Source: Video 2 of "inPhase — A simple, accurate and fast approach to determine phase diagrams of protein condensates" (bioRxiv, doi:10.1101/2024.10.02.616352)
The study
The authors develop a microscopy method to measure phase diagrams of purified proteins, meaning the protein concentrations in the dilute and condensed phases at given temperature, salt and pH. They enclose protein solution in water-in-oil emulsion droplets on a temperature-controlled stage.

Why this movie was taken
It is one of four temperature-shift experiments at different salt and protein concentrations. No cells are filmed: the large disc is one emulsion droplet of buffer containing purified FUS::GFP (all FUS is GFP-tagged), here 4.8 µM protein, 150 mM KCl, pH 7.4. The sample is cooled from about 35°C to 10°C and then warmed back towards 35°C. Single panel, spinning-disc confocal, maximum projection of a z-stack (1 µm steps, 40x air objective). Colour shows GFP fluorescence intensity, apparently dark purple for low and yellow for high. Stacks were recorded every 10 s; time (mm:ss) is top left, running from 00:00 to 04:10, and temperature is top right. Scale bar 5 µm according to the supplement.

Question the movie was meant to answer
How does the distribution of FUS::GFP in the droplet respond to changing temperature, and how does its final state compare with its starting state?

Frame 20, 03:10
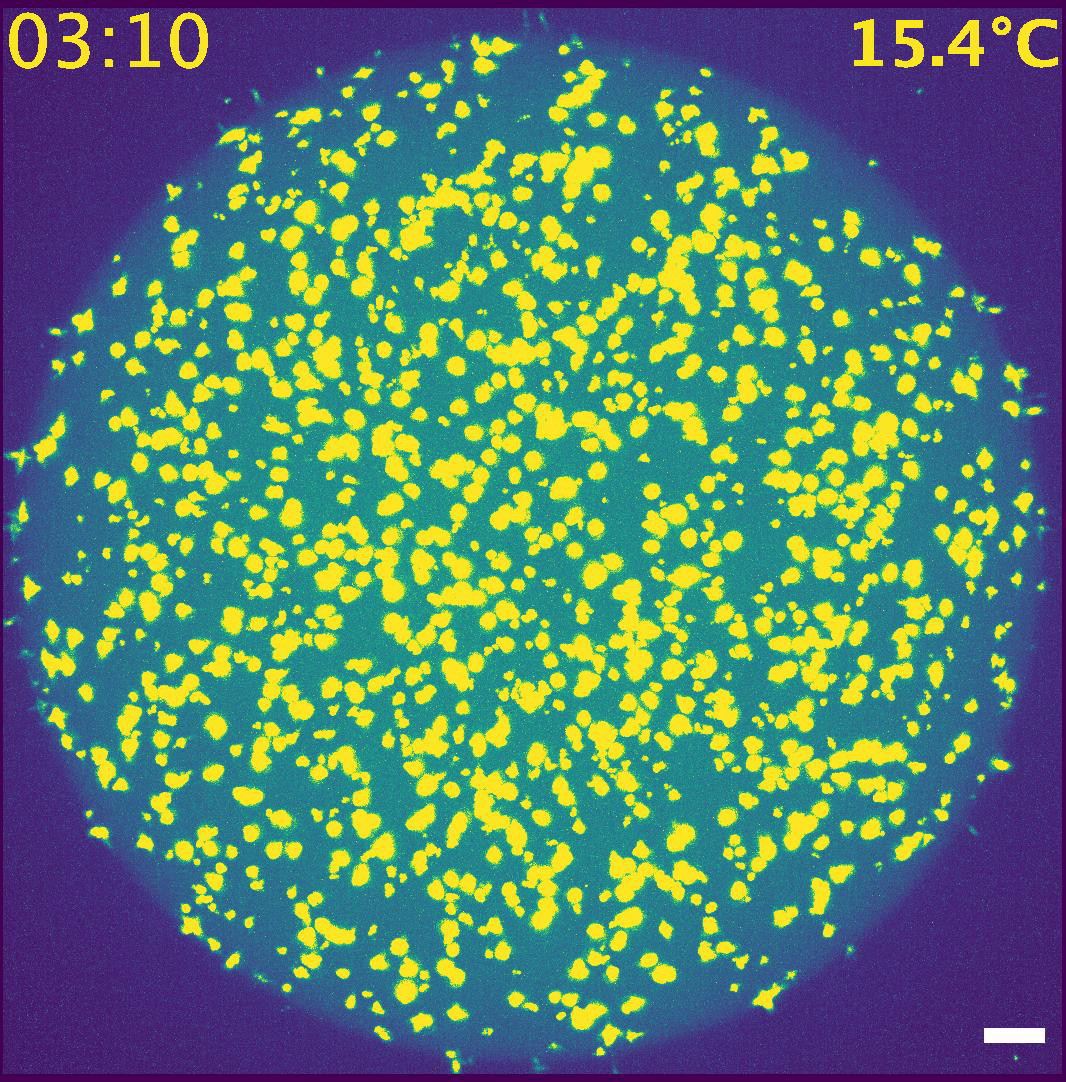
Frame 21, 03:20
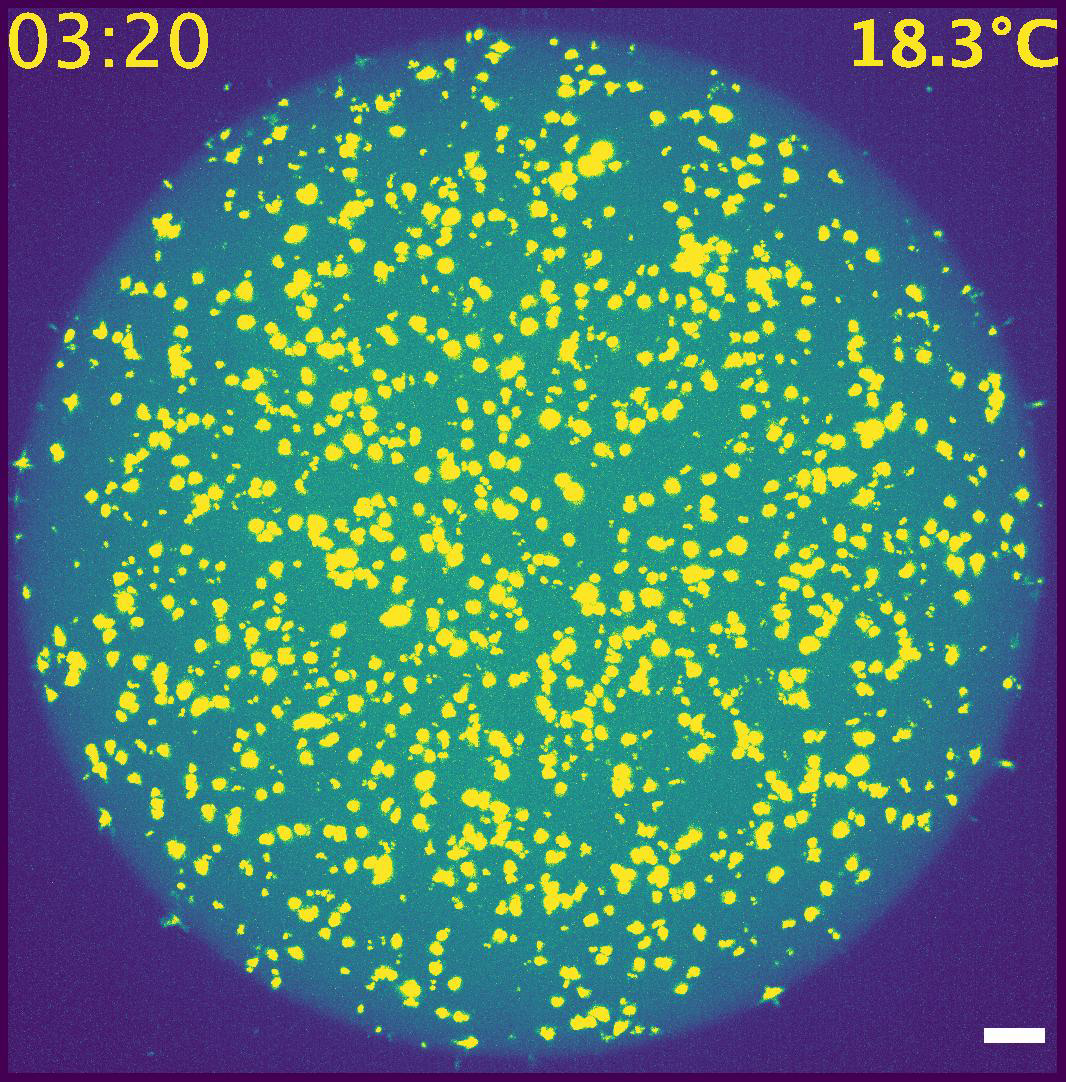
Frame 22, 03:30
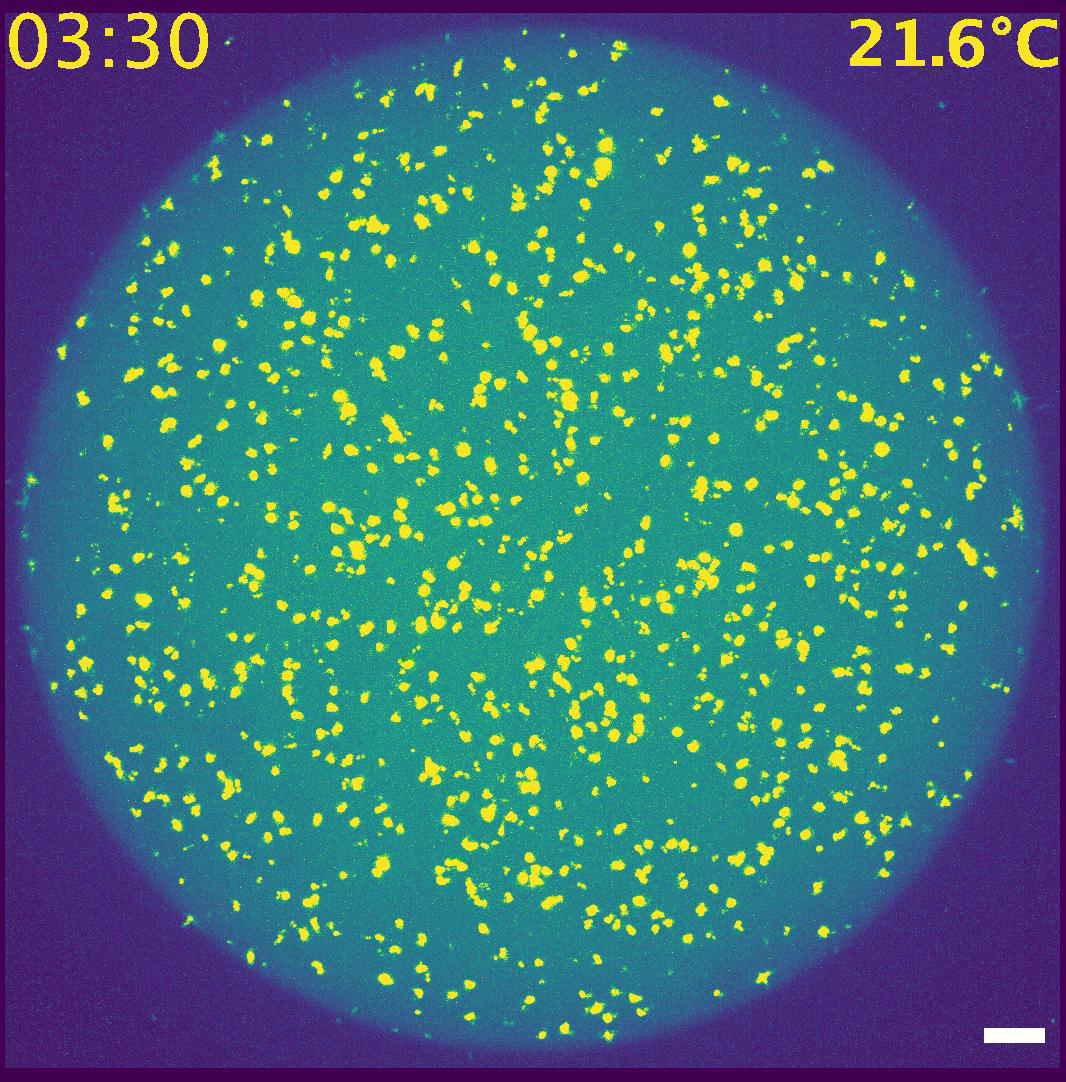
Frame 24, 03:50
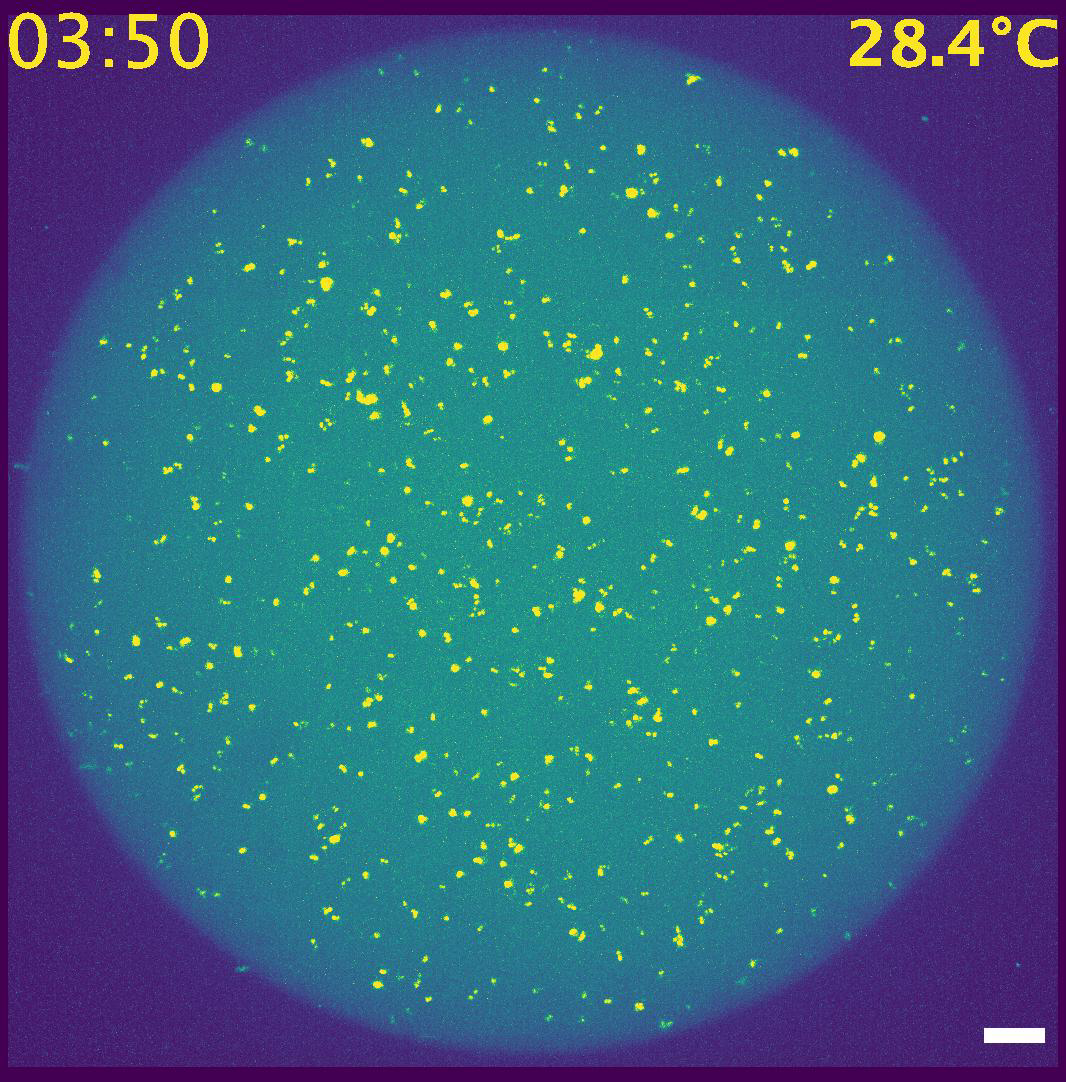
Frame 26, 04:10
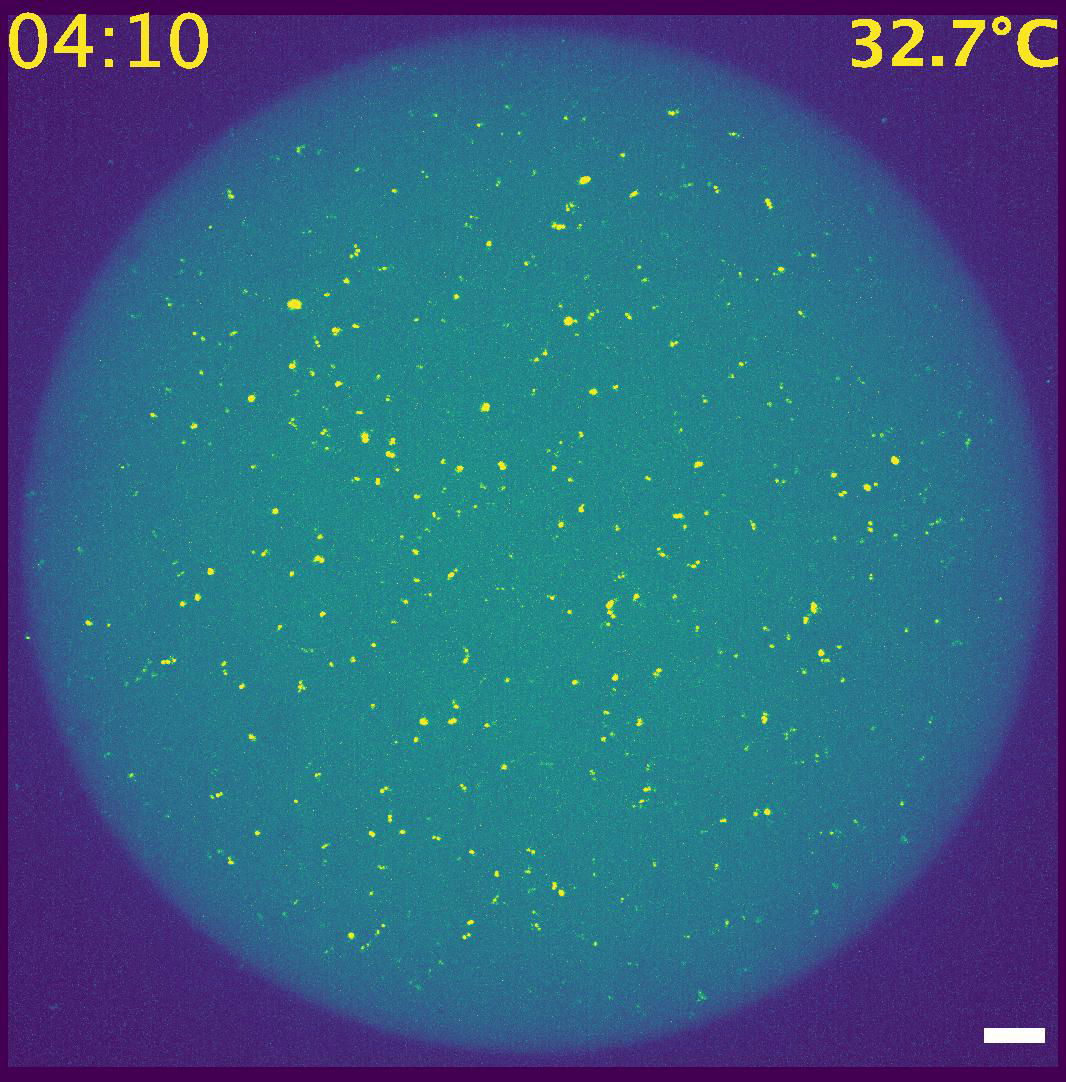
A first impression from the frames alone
Many specks outlast the return to the starting temperature. Seen in frames: about a dozen specks at 30.4°C on cooling, but a few hundred at 30.8-32.7°C on rewarming (frames 25-26). My earlier measurements of the later frames, which are not in these sheets, put the count falling from about 210 to 140 during 90 s at 35°C and then nearly levelling. Inference: one cold episode of about two minutes may leave heat-resistant FUS assemblies. If real, this would be fast compared with the days-to-months maturation cited in my summary. Pre-existing clusters that gathered protein, or very slow dissolution, are alternatives.

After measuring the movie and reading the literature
Some FUS specks survive rewarming at low salt
After one chill lasting a few minutes, drops of the protein FUS did not fully redissolve within about 90-120 s at 35°C in the two low-salt samples, but did almost completely in the two high-salt samples, which the authors already state and plot.

The tests that would show a lasting or solid state were not possible here: there is no longer hold, repeat cycle, seed removal or recovery measurement in any of the four movies. What can be judged is whether specks remain, and where.

They do remain. In the 150 mM movie I count 8-9 specks at 35°C before cooling and 133 at the end of the later 35°C hold. At 100 mM the count goes from 3 to 178. At 200 mM only 3-5 are left and at 300 mM none. So persistence is seen in 2 of 2 low-salt droplets and 0 of 2 high-salt droplets, one droplet per condition. Late specks pasted into the high-salt movies are detected, so their absence there is real. Specks move freely, frames are not repeated and bulk brightness hardly changes.

Two parts of the first reading need narrowing. The few hundred specks at 28-33°C are partly dissolving lag, because the 200 mM movie shows a similar transient. And at 150 mM specks are still being lost: slowing is suggested at three of four thresholds, but the decline remains significant. The firmer evidence is at 100 mM, where no decline is measurable over 110 s at any threshold.

The cause is untested. I favour condensate that has become very slow to release protein at low salt (about 60%, inference). The 100, 150 and 200 mM mixes are similarly undersaturated at 25°C (0.83-0.87, computed), yet survivors per volume differ about 15- and 38-fold. Evidence against: at 100 mM the summed signal rises slightly, protein concentration and cold time vary with salt, and the 150 mM specks are not stable. Seeds are the main rival (about 25%): specks appear above the expected boundary on cooling at low salt only. But starting specks are few, faint ones are scarce, their order at the start is opposite to the survivors', and stocks were filtered.

The source paper already reports this. It states that remnants remain at the lower salts, circles them as 'condensates or aggregates', and plots the residual volume fraction in Fig 3b. Earlier work found that chilled full-length FUS drops need about 50 minutes to redisperse at 23°C and that cycled low-complexity gels become irreversible, while cold-trapped low-complexity condensates dissolved at 40°C. What is left as new is modest: counts, the steady 100 mM hold, and the matched-undersaturation comparison.

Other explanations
1. Pre-existing seeds or clusters that collect protein and keep it; about 25%. For: on cooling, specks appear above the expected 22.7°C boundary at 100 and 150 mM (54 at 25.6°C, 35 at 24.6°C) but hardly at 200 or 300 mM (1 at 25.4°C, 0 at 26.3°C), and low-salt survivors (178, 133) are similar in number to specks just below the boundary (207, 85-223). FET clusters in subsaturated solution are documented (PMC11116469). Against: few faint specks at the start; at the start 150 mM has more specks than 100 mM (8-9 against 3-4), the reverse of survivor order; stocks were passed through centrifugal filters. Seeds below detection are not excluded and could coexist with the leading explanation.
2. Ordinary slow dissolution, unfinished at the end; about 10% as the whole answer. For: 150 mM still falling; full-length FUS drops took about 50 min to disperse at 23°C in PMC4660210. Against: no fall at 100 mM.
3. Imaging artefact, dirt, drift, bleaching, or light-induced crosslinking; about 5% together. Against: moving specks, injection test, none left at 300 mM. Light dose per movie is not known.

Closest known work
Nearest: the source preprint 10.1101/2024.10.02.616352 (opened): same movie, same observation, same salt dependence. Left as new: only speck counts, the non-falling 100 mM hold, and the matched-undersaturation comparison.
PMC4660210 (passages opened): cooled 1-5 µM full-length FUS drops redisperse over about 50 min at 23°C, wild type almost completely; mutant residues read as gel or solid; wild-type low-complexity gels become irreversible after four to five cold-warm cycles. Same: slow or incomplete reversal after cooling. Differs: lower rewarming temperature, longer times, no salt series in the passages read.
PMC8811844 (passages opened): low-complexity condensates formed cold are kinetically trapped but dissolve completely at 40°C, which speaks against lasting heat resistance in that fragment.
PMC11116469 (passages opened): FET clusters in subsaturated solution, formed reversibly; supports the seed rival.
PMC10183042 (passages opened): FUS nanofibrils below the phase-separation threshold, at 1 h and more.
PMC11573347 (title and abstract only): droplets below the critical concentration.

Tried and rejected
Following individual survivors: nearest-neighbour shift 24 px against 31 px in a rotated control (main), 18 against 19 px (100 mM); unsafe at 10 s intervals. Plateau against decay at 150 mM: undecided with count noise, suggestive at 3 of 4 thresholds with scatter-based tests. Hidden faint starting population: little found. Specks' total protein: display saturates. Settling as the cause of the steady 100 mM count: inner and outer zones are both flat, which does not favour it but cannot rule out depth effects. An earlier statement that survivors differ more per volume than in raw number was wrong: per volume the gap is smaller. First colour-inversion script failed, replaced.

